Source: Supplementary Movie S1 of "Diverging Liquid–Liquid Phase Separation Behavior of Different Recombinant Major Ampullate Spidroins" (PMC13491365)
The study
The authors make an engineered spider dragline silk protein, eAGF1(O16)-NRC1, in E. coli. It has 16 repeats of a MaSp1 consensus sequence from Araneus gemmoides plus a C-terminal domain from Latrodectus hesperus. They test in which salt conditions it phase-separates, compare it with a MaSp2-type protein, and spin fibers from the concentrated protein.

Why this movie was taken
It is part of the light microscopy of eAGF1(O16)-NRC1 condensates. It shows purified protein in solution; there are no cells. It is a single greyscale transmitted-light panel with no fluorescent marker, so contrast comes from optical differences only. The paper's phase-separation protocol for this protein is dialysis from guanidine thiocyanate into 10 mM Tris/HCl pH 8 with 200 mM NaCl at room temperature; the exact conditions for this movie are not stated. Scale bar 100 µm. No clock is printed, and the frame interval and total duration are not stated. The paper does not identify the other dark or granular objects in the field.

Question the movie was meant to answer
How do the condensates behave over time, and is their behaviour more like that of a liquid or a solid?

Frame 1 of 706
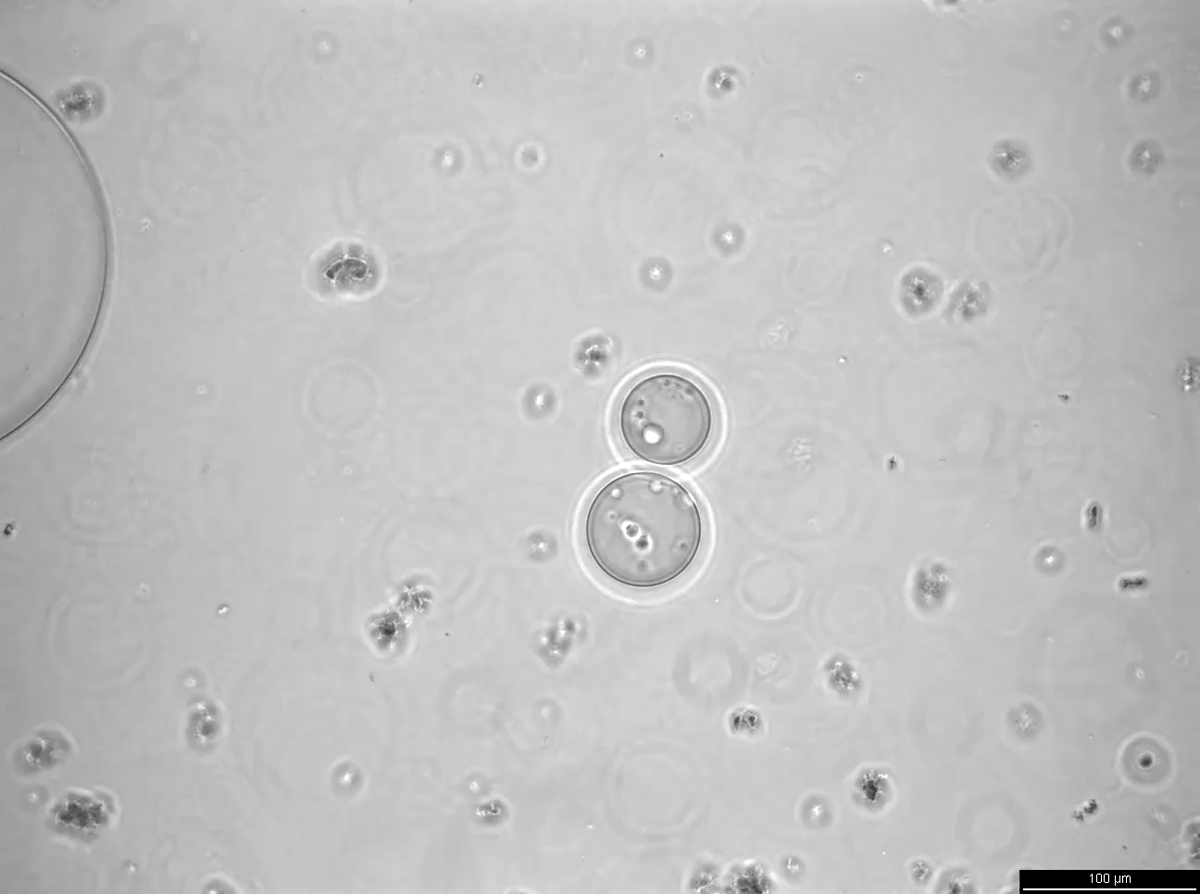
The spider silk protein has probably separated into a protein-rich condensed phase, seen as droplets, within a protein-poor solution. Each chain carries 16 MaSp1-type repeats, in which alanine-rich blocks alternate with glycine-rich stretches, plus a folded C-terminal domain. In other spidroins this domain pairs chains into dimers, although salts that drive phase separation can loosen the pairing, and low-affinity contacts between repeats drive condensation [PMC10311596]. Such concentrated liquid is thought to resemble the fluid dope that spiders store before drawing fibers [PMC11557605].

Two condensates, roughly 52 and 66 µm across, lie side by side with smooth, circular outlines, as expected when interfacial tension minimises surface area. Roundness alone does not prove fluidity, because a droplet can gel after rounding up. Both hold small round inclusions, possibly pockets of dilute phase or smaller trapped bodies; transmitted light cannot tell which. A much larger smooth-edged body, cut off by the field edge but curved as if about 250 µm across, may be another condensate. The irregular granular clumps could be aggregated protein, but their identity is unknown.

The pair has not merged: two separate outlines remain, about 5 µm apart. The test is whether they coalesce and relax into one sphere, as liquids do, or stick together and keep their shapes, as gels or solids would.

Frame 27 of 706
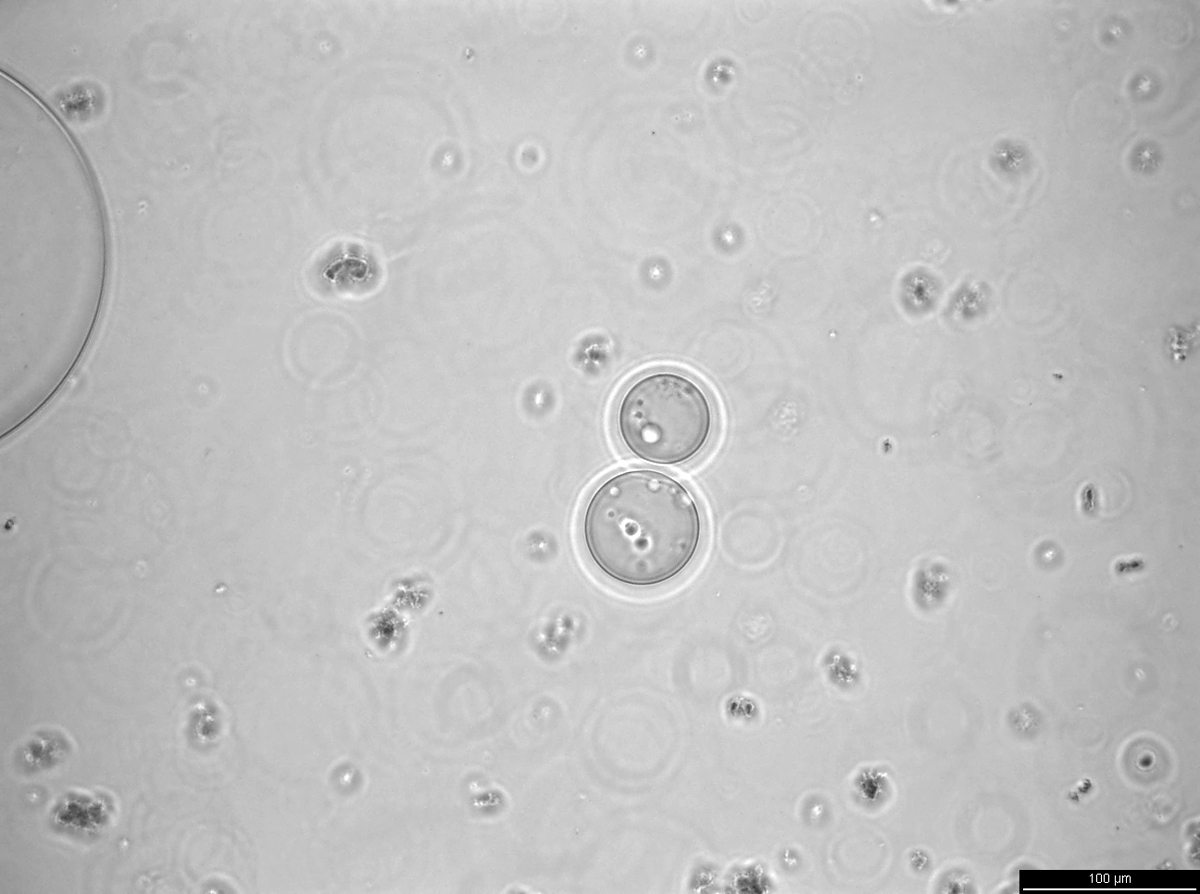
The two condensates stay round and separate, so this interval does not yet tell liquid from gel, but the gap between their outlines narrows slightly, from about 5.4 to 4.9 µm. Each shifts by only about a micrometre along the flow, the lower one a little farther. Their inclusions hold essentially the same arrangement, which suggests no strong internal circulation but does not measure viscosity, especially without a time scale.

The surrounding dilute solution is flowing. Rods and small particles drift together in much the same direction by about 10–12 µm, and several fainter, defocused bodies by 20–30 µm, whereas some clumps move only 4–7 µm and several large ones stay put. The faster bodies probably lie at another depth, farther from a chamber surface, while the stationary ones have probably settled or stuck there. Convection or slight pressure differences could drive such flow. The condensates may likewise be resting on a surface, so weak flow does little to press them together. Two liquid drops can also sit side by side until the solution between them has drained away.

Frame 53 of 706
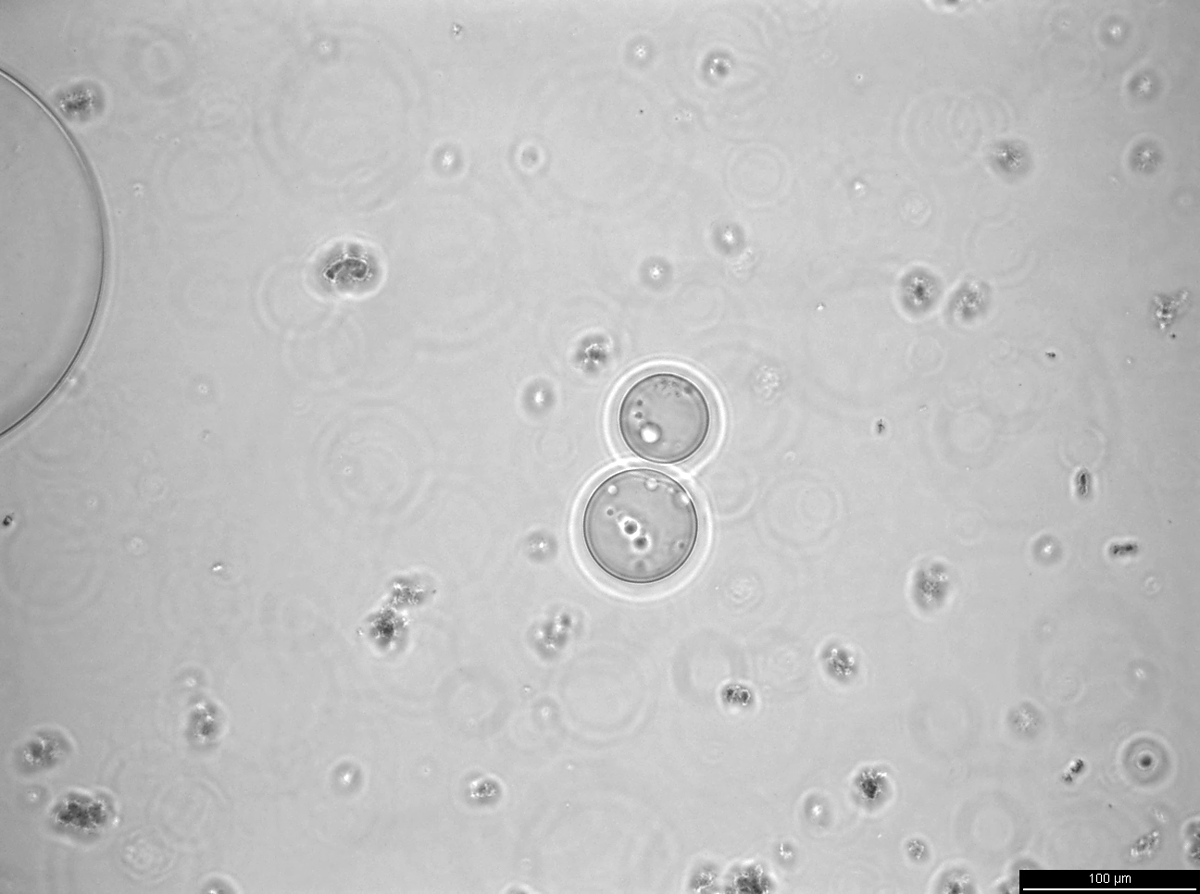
The condensates still do not coalesce: both keep their separate circular outlines, and their inclusions hold essentially the same arrangement. The lower one creeps a little more than a micrometre with the flow and the gap narrows again, to about 4.4 µm, so it is not firmly stuck. This remains compatible with liquid drops kept apart by solution, with drops lying at slightly different heights, or with gelled bodies.

The dilute phase keeps flowing in the same direction throughout. Suspended particles advance about 5–15 µm and the fainter granular bodies about 20–25 µm, while the large clumps beside them barely move. Such steady, shared motion points to bulk flow rather than Brownian wandering, and the spread of speeds supports the idea of particles at different depths.

The flow runs roughly along the axis joining the two condensates, so drag could push the lower toward the upper. That they move so much less than free particles suggests friction with a surface, or slow fluid near it, so the flow has not yet tested their fluidity.

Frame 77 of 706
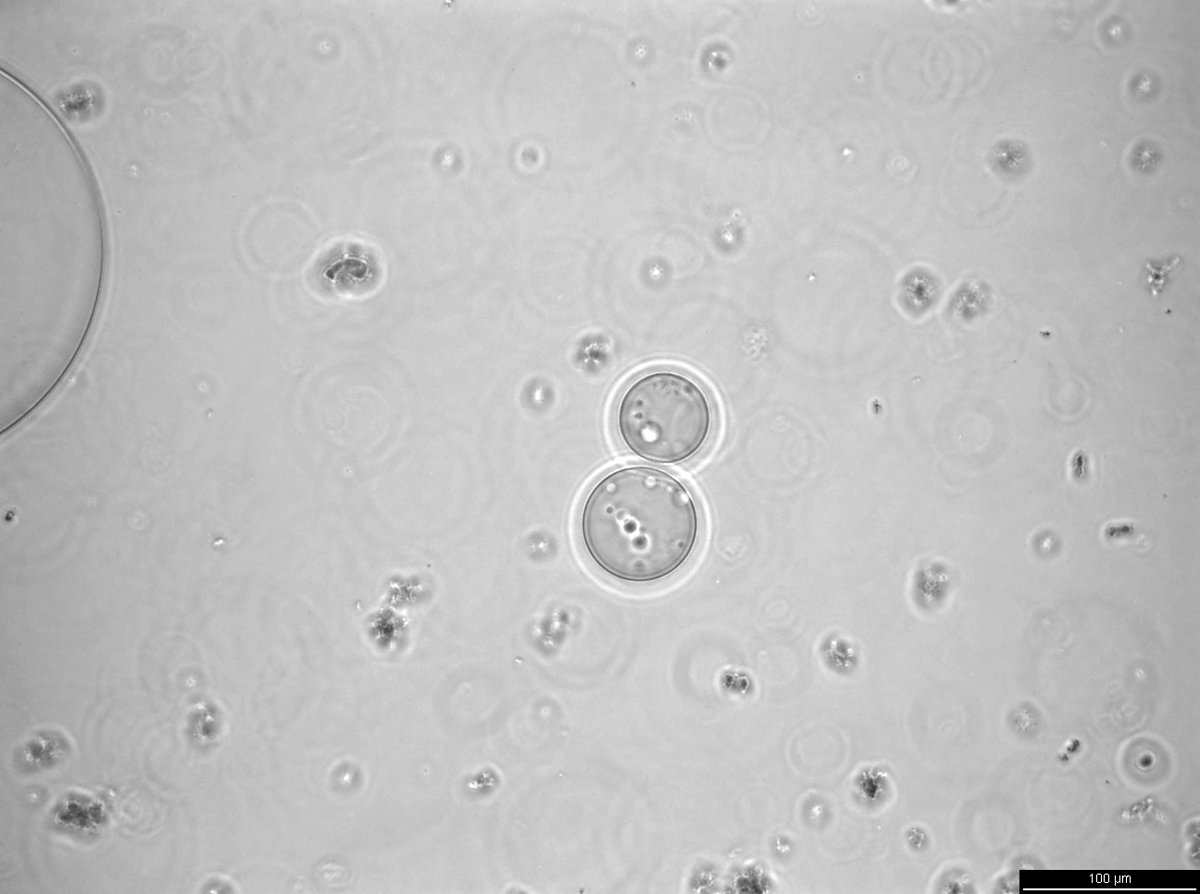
The lower condensate keeps creeping toward the upper one: it moves about a micrometre along the flow while the upper stays put, so the gap between their outlines narrows from about 4.4 to 3.8 µm. Each step is small, but the narrowing has gone the same way since the start, so weak drag may be sliding or rolling the lower body slowly near a surface.

Both stay circular, with no neck or flattened contact, and their inclusions move by less than about a micrometre relative to the outlines. A liquid condensate under so gentle a push, with solution still separating it from its neighbour, could look just like a gelled one, so the material state remains open.

The dilute phase still flows the same way, carrying small particles about 10–20 µm past nearly stationary clumps. Two rod-like particles of different orientation travel about 10 µm without visibly turning, which suggests that local shear is weak and would deform a condensate little, even a liquid one.

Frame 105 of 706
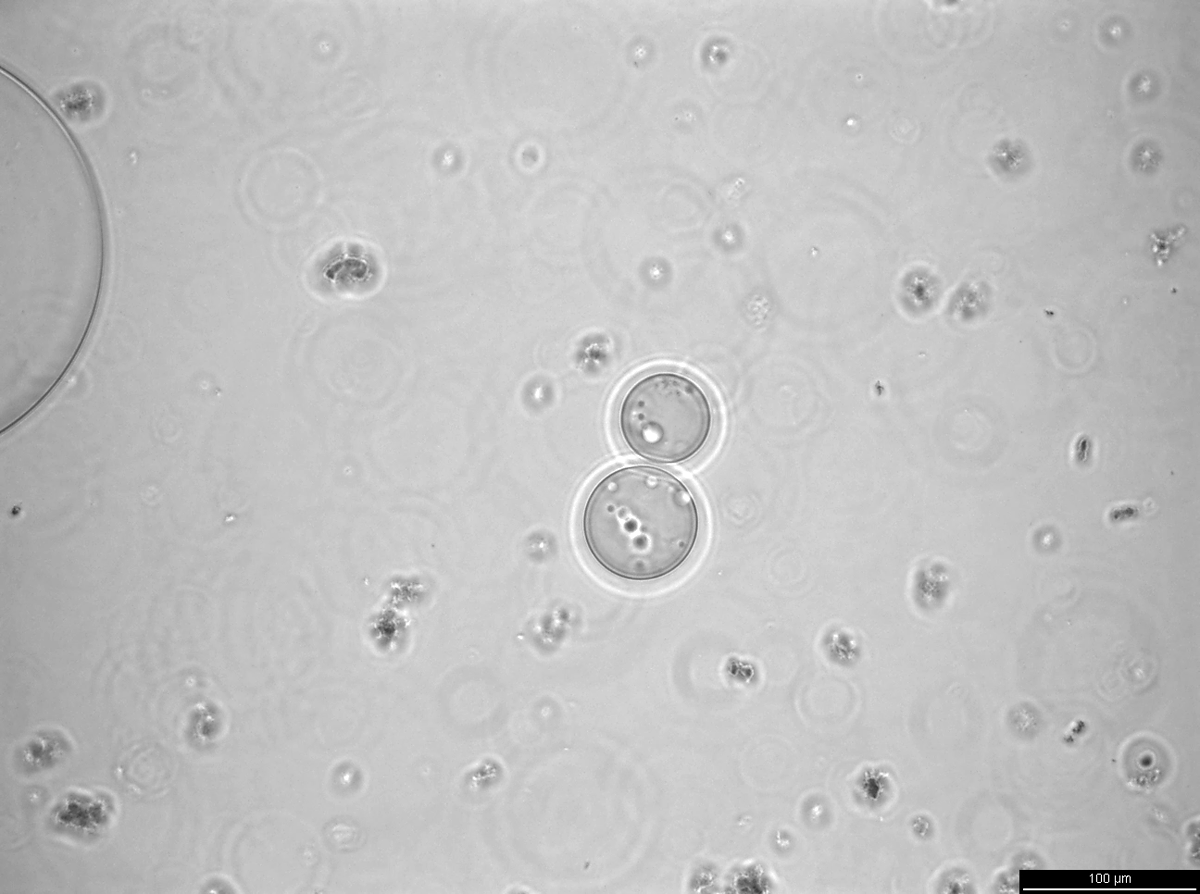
The condensates remain separate, smooth-edged circles, but they keep closing: the gap shrinks from about 3.8 to 3.0 µm without opening into a bridge of protein-rich phase. The carrying flow turns by roughly 40° late in the interval, and both condensates shift sideways with it by up to a micrometre while stuck clumps stay put, so both are loosely held.

Several inclusions have by now slipped back about 2–3 µm relative to the outlines since the first frame, while others have hardly moved. Slow rolling near a surface or weak internal circulation could do this, with inclusions at different depths moving unequally.

The dilute phase carries small particles about 10–17 µm and rods about 10 µm. Some clumps below the pair advance 5–7 µm while others stay put, so clumps differ in how firmly they are held or how deep they lie. I should correct my inference of weak shear from the rods: their in-plane orientation says little about shear through the depth, which the unequal particle speeds suggest is present. Without contact or visible deformation, liquid and gel both remain possible.

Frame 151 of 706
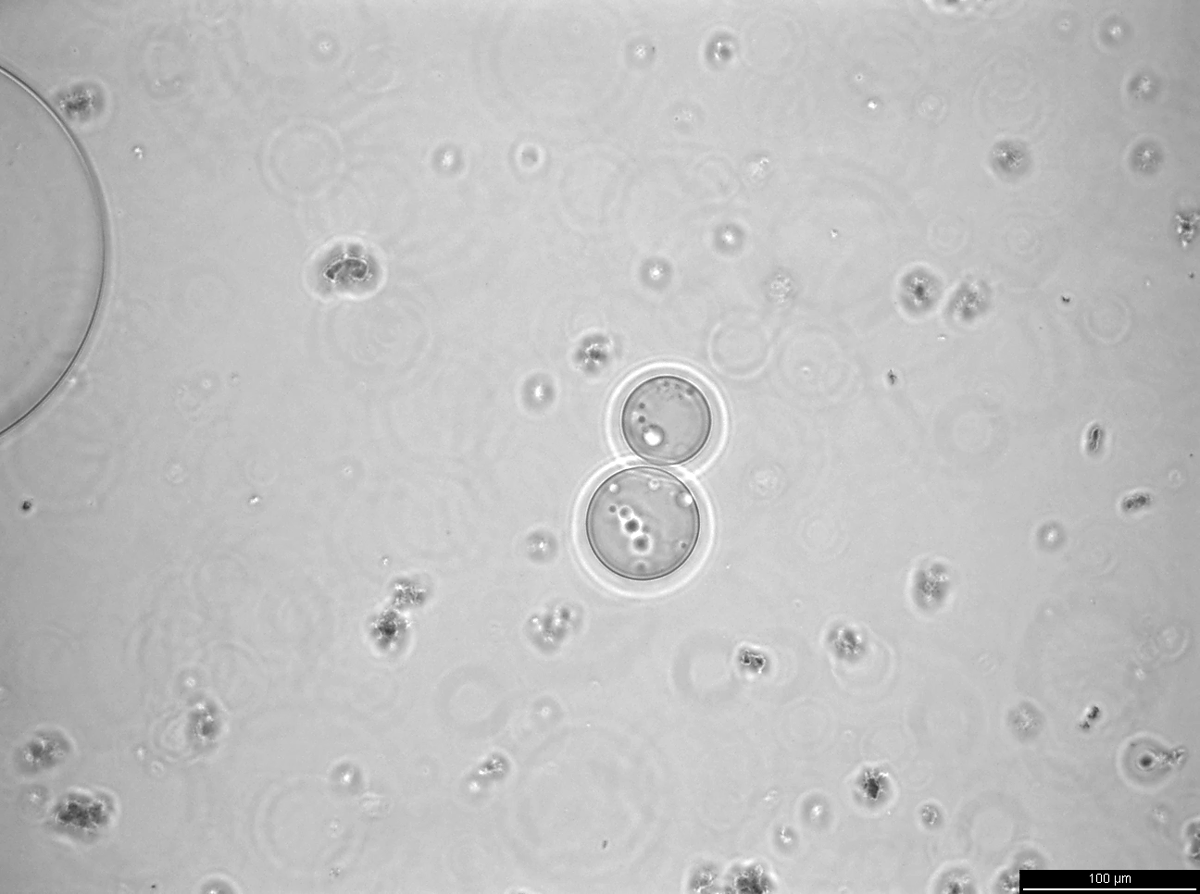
The dilute phase appears to be slowing while the condensates inch closer without fusing. Rods advance about 9 µm and small particles about 10–18 µm, similar to the last interval but over many more frames, and now obliquely to the axis joining the pair. If frames are evenly spaced, the flow is fading, as it would if a disturbance from loading the chamber were dying away.

The upper condensate shifts about a micrometre toward the lower, partly against the flow, while nearby settled clumps stay put, and the gap shrinks from about 3 to 2 µm. This weakens my idea that drag on the lower condensate alone drives the approach. Sliding on a surface or slight settling could contribute.

Each condensate stays circular, with no neck and no flattened face, and its inclusions shift by less than about a micrometre relative to the outline. Their material state remains untested: two liquid drops still separated by solution would look the same as two gelled spheres.

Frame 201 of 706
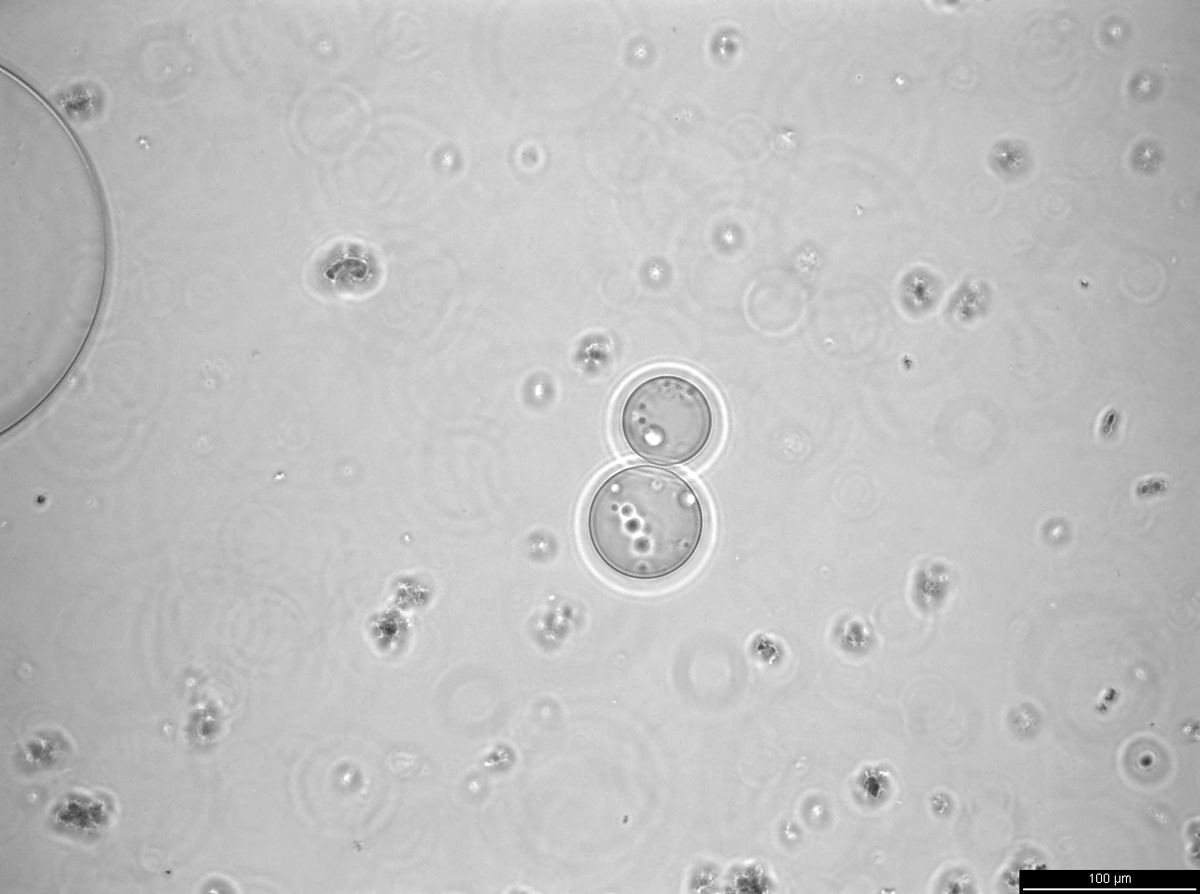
The dilute phase nearly stalled and then flowed again. Up to about frame 176 the rods barely moved and small particles even slipped back a micrometre or two; afterwards rods advanced about 12 µm and some fainter bodies 20–30 µm. This corrects my reading of a dying disturbance: the driving force is intermittent, perhaps small pressure or temperature changes.

Both condensates follow these swings. Each slips back by about a micrometre during the stall, and when the flow resumes the lower advances about 2.3 µm and the upper about 1.4 µm. The gap closes from about 2 to 1 µm, mostly after the flow returns. Unequal drag on two loosely held bodies would explain this better than attraction between them.

Their outlines now almost meet, but no neck forms and neither side flattens. Inside the lower condensate some inclusions slip back by 1–2 µm relative to the outline, which again fits slow rolling or weak circulation. Near-contact makes the pair more informative, but it still cannot separate liquid drops with solution between them from gelled spheres, or bodies slightly offset in depth.

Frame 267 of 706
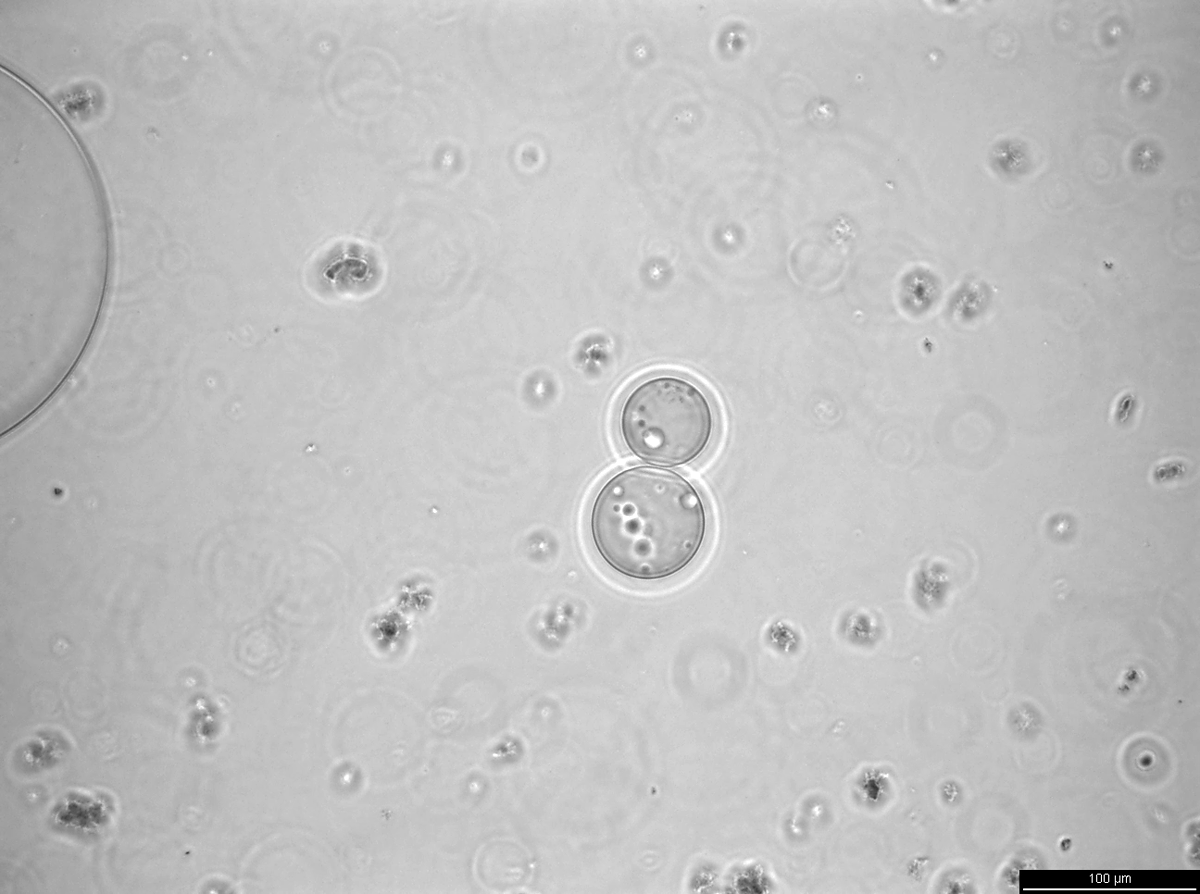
The condensates still do not merge, but their outlines come almost into contact: the gap falls from about 1.1 to 0.2 µm. The flow is uneven, slowing sharply and turning sideways after about frame 211 before recovering part of its speed. Over the interval rods, a dark clump below the pair and small particles advance about 12–17 µm, and some fainter bodies up to about 35 µm.

The lower condensate moves about 1.5 µm, mostly sideways, while the upper settles about a micrometre toward it. The lower body may be sliding along the upper, its forward path blocked by a thinning film of solution, or simply following the sideways flow. Friction with the chamber surface could also keep the step small.

Both outlines stay circular, without a neck or flattened faces. Inclusions in the lower condensate slip back a further 1–2 µm relative to its outline, against the flow, as slow rolling or weak internal circulation would cause. The gap has only just closed to the limit of what the outlines can show, so the lack of fusion does not yet count against liquid drops; a draining film, gelled interfaces or an offset in depth would each look like this.

